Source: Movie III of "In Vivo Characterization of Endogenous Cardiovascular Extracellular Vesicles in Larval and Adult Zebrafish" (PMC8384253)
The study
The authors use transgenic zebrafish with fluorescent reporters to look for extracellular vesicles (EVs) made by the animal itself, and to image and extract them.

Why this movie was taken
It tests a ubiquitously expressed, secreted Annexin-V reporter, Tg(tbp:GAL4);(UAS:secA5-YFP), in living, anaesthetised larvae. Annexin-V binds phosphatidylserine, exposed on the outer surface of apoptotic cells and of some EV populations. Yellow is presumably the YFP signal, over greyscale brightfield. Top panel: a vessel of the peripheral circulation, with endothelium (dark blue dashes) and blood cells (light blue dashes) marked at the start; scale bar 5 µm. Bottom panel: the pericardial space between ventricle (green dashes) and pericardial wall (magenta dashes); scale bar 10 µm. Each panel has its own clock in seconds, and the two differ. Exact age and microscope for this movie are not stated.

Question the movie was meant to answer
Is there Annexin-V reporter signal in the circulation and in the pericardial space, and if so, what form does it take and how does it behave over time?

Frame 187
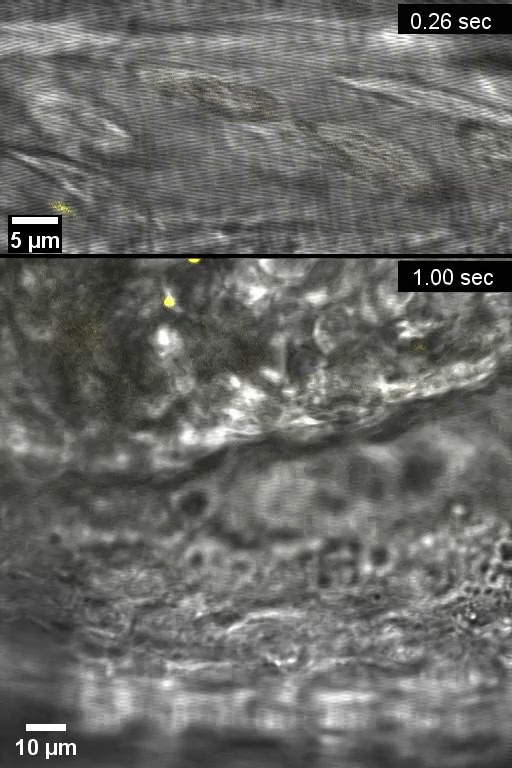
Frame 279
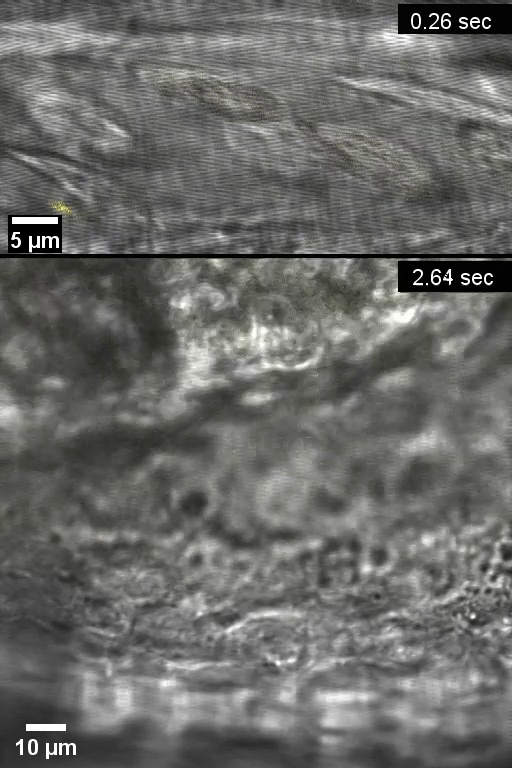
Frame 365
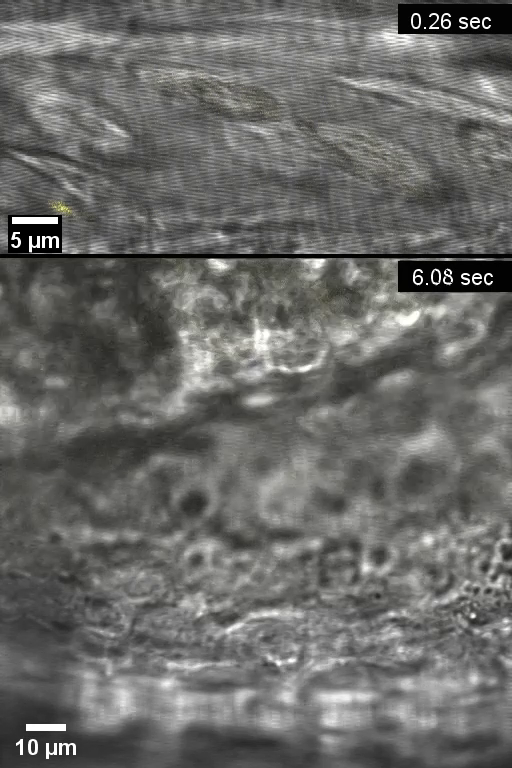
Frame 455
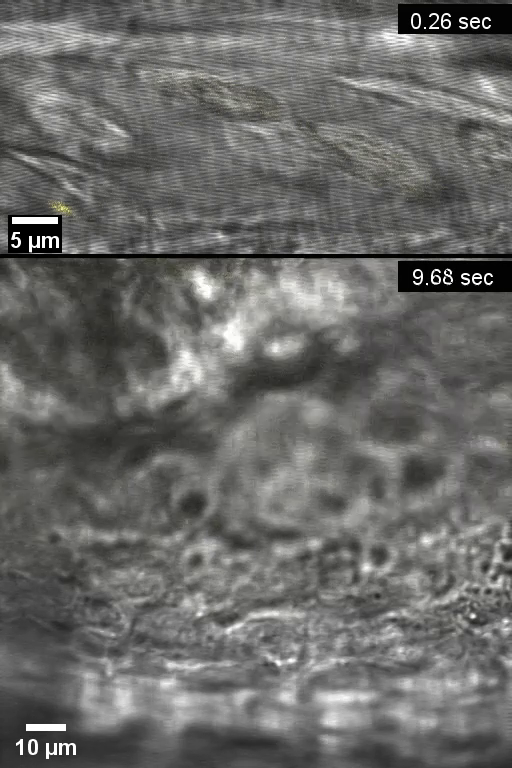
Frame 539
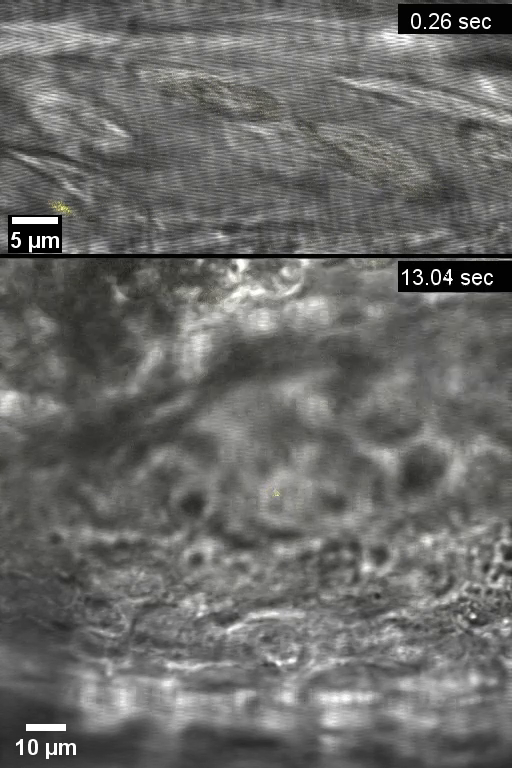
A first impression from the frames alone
A few intense positive sites return at matching beat phases, as if phosphatidylserine-exposing material were fixed in the heart. Seen: at 1.00 s two compact spots inside the filled ventricle are brighter and larger than the small pericardial particles. One appears near the same place at 1.52 s, beside a refractile structure, and a dimmer one at 2.56 s. The kymograph shows flashes at this depth through the rest of the movie. Inference: phase-locked return favours material attached to endocardium or trabecular muscle over passing blood cells. Candidates are a dying cardiac cell, a resident phagocyte, captured EVs or an autofluorescent granule. Captured EVs would make the heart lining a possible uptake site, but nothing here shows capture.

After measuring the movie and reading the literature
Glowing specks stay fixed inside the beating ventricle
In one zebrafish larva, specks lit by a reporter that sticks to dying cells and vesicles came back to the same places in the heart (the clearest on 38 of 48 beats), so they appear to be attached to the heart and not carried by blood, but the movie cannot say what they are.

What these specks are could not be tested: no reporter-negative fish, second reporter fish or cell marker is available in the movies opened. What can be tested is whether they are attached to the heart, and in this one larva they appear to be.

The movie was made to show Annexin-V-labelled particles drifting in blood and around the heart of a three-day zebrafish larva. It also contains signals that do not drift. Site A, inside the ventricle, returns on 38 of the 48 beats it spans and is never absent twice running. After the annotation pause its timing departs from a strict beat by 8.5 ms, less than the camera's sampling error. When A and a second site, B, are both visible (14 frames) their separation stays at about 12.4 µm, within 1-2 pixels. A third site, C, lies at the inner side of the right wall, on 22 of about 49 beats. Brightfield of the lower panel predicts A and C to within 2 pixels. Frames are not looped. Passing blood cells are very unlikely.

Some measurements are weaker. A is undetected on 10 beats; in three tissue-matched misses faint yellow remains at or near the site, and the rest were not checked individually. The tissue model did not usefully predict B sideways. The brightfield texture around A changes from beat to beat, consistent with blood moving past, but it also means the structure holding A is not seen. The first reader's refractile neighbour is not stable, and the dimmer spot at 2.56 s is A at the panel edge.

The reporter binds phosphatidylserine, so dying-cell fragments are the ordinary reading. A appears about 2.4-2.9 µm wide, similar to the 2-4 µm annexin-positive death bodies in embryonic mouse ventricle and trabeculae, but motion and display saturation inflate it. Autofluorescence remains possible. Vesicle capture by the heart lining is possible too, but no particle is seen arriving.

The source text read, Supplemental Figure II and the video legend discuss only the aorta and pericardial fluid. The paper does report static cardiomyocyte vesicles at the pericardial wall, a different location. A related zebrafish line paper describes no discrete ventricular signal in its text.

The practical value is modest: in this clip not every yellow flash is a free vesicle, so counts near the heart should check for fixed sites. A brief heart arrest with endocardial, muscle and macrophage markers, beside a reporter-negative sibling, would settle identity.

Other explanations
1. Passing blood cells or circulating EVs: about 3%. Against: timing within sampling error, constant A-B spacing, tissue-predicted position of A and C. For: A is missed on 10 of 48 beats and its brightfield surroundings change. 
2. Autofluorescent or pigment granule, or scattered light: about 20%. For: no reporter-negative fish; the yolk is strongly yellow in the overview. Against: compact, and many bright refractile points are not yellow. 
3. EVs captured and accumulated by endocardium or a resident macrophage: about 12%. For: free annexin-positive particles exist, and the paper shows macrophages holding endothelial EVs. Against: no arrival, capture or growth is seen; A is present from 0.2 s into the clip. 
4. Other fixed phosphatidylserine or reporter accumulation (adherent thrombocyte, live-cell exposure, secreted-reporter aggregate): about 10%. No discriminating evidence. 
5. Looping or splice artefact: excluded by non-identical frames.

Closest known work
Nearest, PMC7205869 (opened, passages read): mouse with secreted Annexin V-YFP. Same: reporter principle and bright compact signals in developing ventricular wall and trabeculae, including 2-4 µm bodies. Differs: mouse, sections, nuclear and caspase evidence. Left as new: only that such fixed signals can be followed over about 48 beats in one living larval fish, unidentified. 
PMC8394350 (opened, passages and Results onward): UAS:SEC-Hsa.ANXA5-YFP,myl7:RFP zebrafish at 72 hpf; YFP in 'tissue and muscle area', no discrete ventricular sites in the text; its figures were not viewed. That transgene carries a heart RFP marker; whether the source fish share it was not verified. 
PMC8384253 (source, opened): free EVs, static EVs at the pericardial wall, macrophage uptake; not these sites. 
PMC7819464 (opened, cell-death keywords gave no match): no comparison. 
PMC11234374 (search result only): mutant cardiomyocyte extrusion. 
The original line paper (source reference 30) was not opened, so an earlier report there cannot be excluded.

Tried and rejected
Looping or splice: rejected, no identical frames. Different object on each beat: rejected for A by timing, spacing and tissue prediction. Loss of signal over time: no significant trend in peak (rho -0.25, p=0.20, n=29). Stable refractile partner: rejected. Tissue prediction of B: failed in x, and B is cut by the panel edge. Other movies as controls: s004 labels all membranes green; s008 and s010 use heart mCherry or myl7:GFP with Cy5 particles; s003 is peripheral circulation by its legend and its frames were not inspected. None tests this reporter. A strict size comparison with pericardial particles was not made, because thresholds and focus differ.

